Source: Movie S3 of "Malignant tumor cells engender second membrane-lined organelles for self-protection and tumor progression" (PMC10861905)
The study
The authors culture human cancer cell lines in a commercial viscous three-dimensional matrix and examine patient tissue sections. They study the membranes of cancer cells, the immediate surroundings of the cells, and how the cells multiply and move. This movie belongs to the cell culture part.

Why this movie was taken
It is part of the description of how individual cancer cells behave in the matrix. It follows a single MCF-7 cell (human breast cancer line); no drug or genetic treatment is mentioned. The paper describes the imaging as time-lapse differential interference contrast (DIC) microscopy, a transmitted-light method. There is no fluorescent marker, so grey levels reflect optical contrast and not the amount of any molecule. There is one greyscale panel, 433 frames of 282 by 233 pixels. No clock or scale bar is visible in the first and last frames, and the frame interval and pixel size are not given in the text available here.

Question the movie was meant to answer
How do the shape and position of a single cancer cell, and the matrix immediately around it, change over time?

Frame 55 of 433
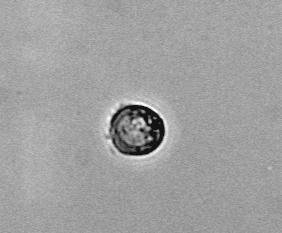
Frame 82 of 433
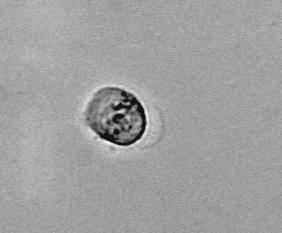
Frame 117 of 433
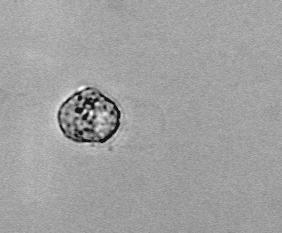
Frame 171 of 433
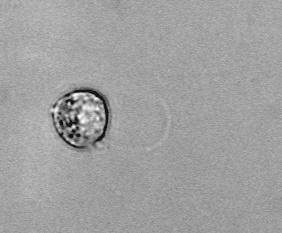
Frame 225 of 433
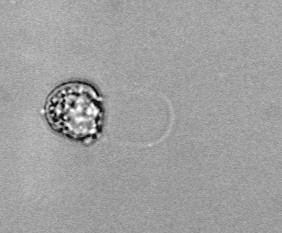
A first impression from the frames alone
Granules gather at the future rear before each change of direction. Frames: before each of the three directed runs, dark granules already crowd the end that will trail. They lie on one side at 38-55 before the first run (62-117), on the leading side at 136-235 before the reversal (247-271), and on the side away from the vacated capsule at 321-346 before the second reversal (349-363). My notes said granules do not reliably mark the rear; they may instead predict it. During the first run they shift from trailing to leading half (112-136) long before the cell reverses. Inference: organelle or centrosome position, or the cortical state that places organelles, could bias where contraction builds next. Limits: three events in one cell, noticed after the fact, and late focus changes alter granule contrast.

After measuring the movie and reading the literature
Granules face away from the next run
In one breast cancer cell shuttling inside its own capsule, dark granules sat on the side that became the rear before three of three runs (the third weakly), but the cell's position in the capsule predicts those three directions equally well.

What cannot be tested comes first. To show that granules forecast direction one needs many cells, and runs that resume the same way after a pause. This movie has one MCF-7 cell and three alternating runs; nothing is labelled or displaced.

Within that limit, granules lay on the future rear before 3 of 3 runs. Before the first, leftward run they lay on the right, offset +0.08 to +0.17 of a radius. The front then advanced nearly clear of granules. The offset changed sign near frame 105, or 122-126 in looser measures, with the cell still moving left. It stayed left through the pause, shrinking, until the cell turned right at about 231. At 30 s per frame that is 52-64 minutes. The third event is weak: focus has inverted the contrast, offsets are +0.04 to +0.17, and one measure falls back to zero.

A rule without granules does as well. "Move away from the nearer end" is right in the same three episodes, for midpoints from 80 to 125 pixels, though it was chosen afterwards. Across all moving frames granules do better at 20 frames ahead (0.81 against 0.64), but current velocity does at least as well (0.85), and at 40 and 80 frames granules and position are similar.

My preferred reading, at 45%, is that granules lag in a run, then settle toward the blind end, so alternation makes that side the next rear. Several measurements go against it. Catch-up during a run was seen in 1 of 3 runs: in run 2 granules crossed only after the cell stopped, and in run 3 not before it was cropped. The first run has no visible predecessor. Models using future displacement fit better than those using past displacement. Anticipatory polarity (20%) and rotation of the nucleus-granule axis (20%) stay open; a bright-body proxy for the nucleus sits opposite the granules at each rest, but it is not an independent measure.

Other movies give no clean test. In S4, one of two usable Bxpc3 cells trails its spots, the other has its darkest cluster in front, so granules are not a dependable rear marker there.

The paper does not mention granules in the text read. Fig. S9A shows them in the first run and before the first reversal but never marks them; Figs 1 and 2 do not show this experiment. The nearest opened paper reports nucleus-first, centrosome-behind movement in Dictyostelium; organelle side can switch in leukocytes. What remains new is small: a granule offset standing before three runs of one cell, cause untested.

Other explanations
1. Anticipatory polarity (nucleus-granule axis or cortex set first). For: 3 of 3 events in one cell; better fit to future than past displacement; over all moving frames granules beat the position rule at 20 frames ahead (0.81 against 0.64). Against: at 40 and 80 frames ahead the two are similar (0.74 against 0.71, 0.75 against 0.78), current velocity is as good or better at 20 (0.85); leads differ several-fold; 1 of 2 usable S4 cells has its darkest cluster in front. About 20%.
2. Rolling, or rotation of the nucleus-granule axis. For: runs 1 and 2 move the cell 55 and 59 px, nearly two radii; a bright-body proxy for the nucleus lies opposite the granules at every rest (-0.10, +0.21, -0.29) and correlates with them at r = -0.55. Against: no counter-flow found, though one focal plane cannot exclude it; the proxy is not independent of granule darkness and is on the same side as granules late in run 3. About 20%.
3. Focus or contrast artefact. For: dark-to-bright change through the movie; event 3 depends on settings. Against: events 1 and 2 are visible by eye and a contrast-sign-independent texture measure agrees. About 5% for the whole pattern, 35% for event 3.
The remaining 10% is left to causes not listed.

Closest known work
Nearest opened: PMC9179490, Dictyostelium in channels, pillars and gels moves nucleus-first, centrosome behind; turning displaces the centrosome temporarily. Same: internal axis with material behind the nucleus. Differs: labelled centrosome, seconds-scale. Left as new: an unlabelled granule offset standing before 3 of 3 runs in one MCF-7 cell.
PMC12307229 (opened): leukocytes carry organelles behind the nucleus and place them, lysosomes and Golgi included, in front under tight confinement. Same: switchable side. Differs: set by constriction.
PMC4522647 (opened): leader blebs largely exclude membranous organelles. Same: organelle-poor front. Differs: no reversal test in the passages read.
PMC6373915 (opened): Golgi position aligns before nuclear orientation on wrinkled substrates. Same: organelle axis comes first. Differs: adherent fibroblasts, many cells.
PMC9337749 (opened): review of front-biased blebs with rear linkers; no granule forecast in the passages read.
PMC8595366 (search abstract only): HL60 reversals in channels, strong rears refractory.
Ten searches found no paper on granule side forecasting reversal in a cancer cell; open literature only.

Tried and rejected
First segmentation merged shading and capsule with the cell. Second mask included halo and debris before frame 50, so offsets were re-measured. Circular-shift significance rejected, three runs only. Local matching did not separate rolling from translocation. The 81-of-81 score of a check is 3 episodes of 24-30 neighbouring frames, so it counts as 3 of 3. Past-against-future fits favour future but cannot decide with three runs. My earlier statement that granules reach the front by the end of the first two runs was wrong for run 2 and is withdrawn. S4 tracks near y 700-770 jump between objects; not used.

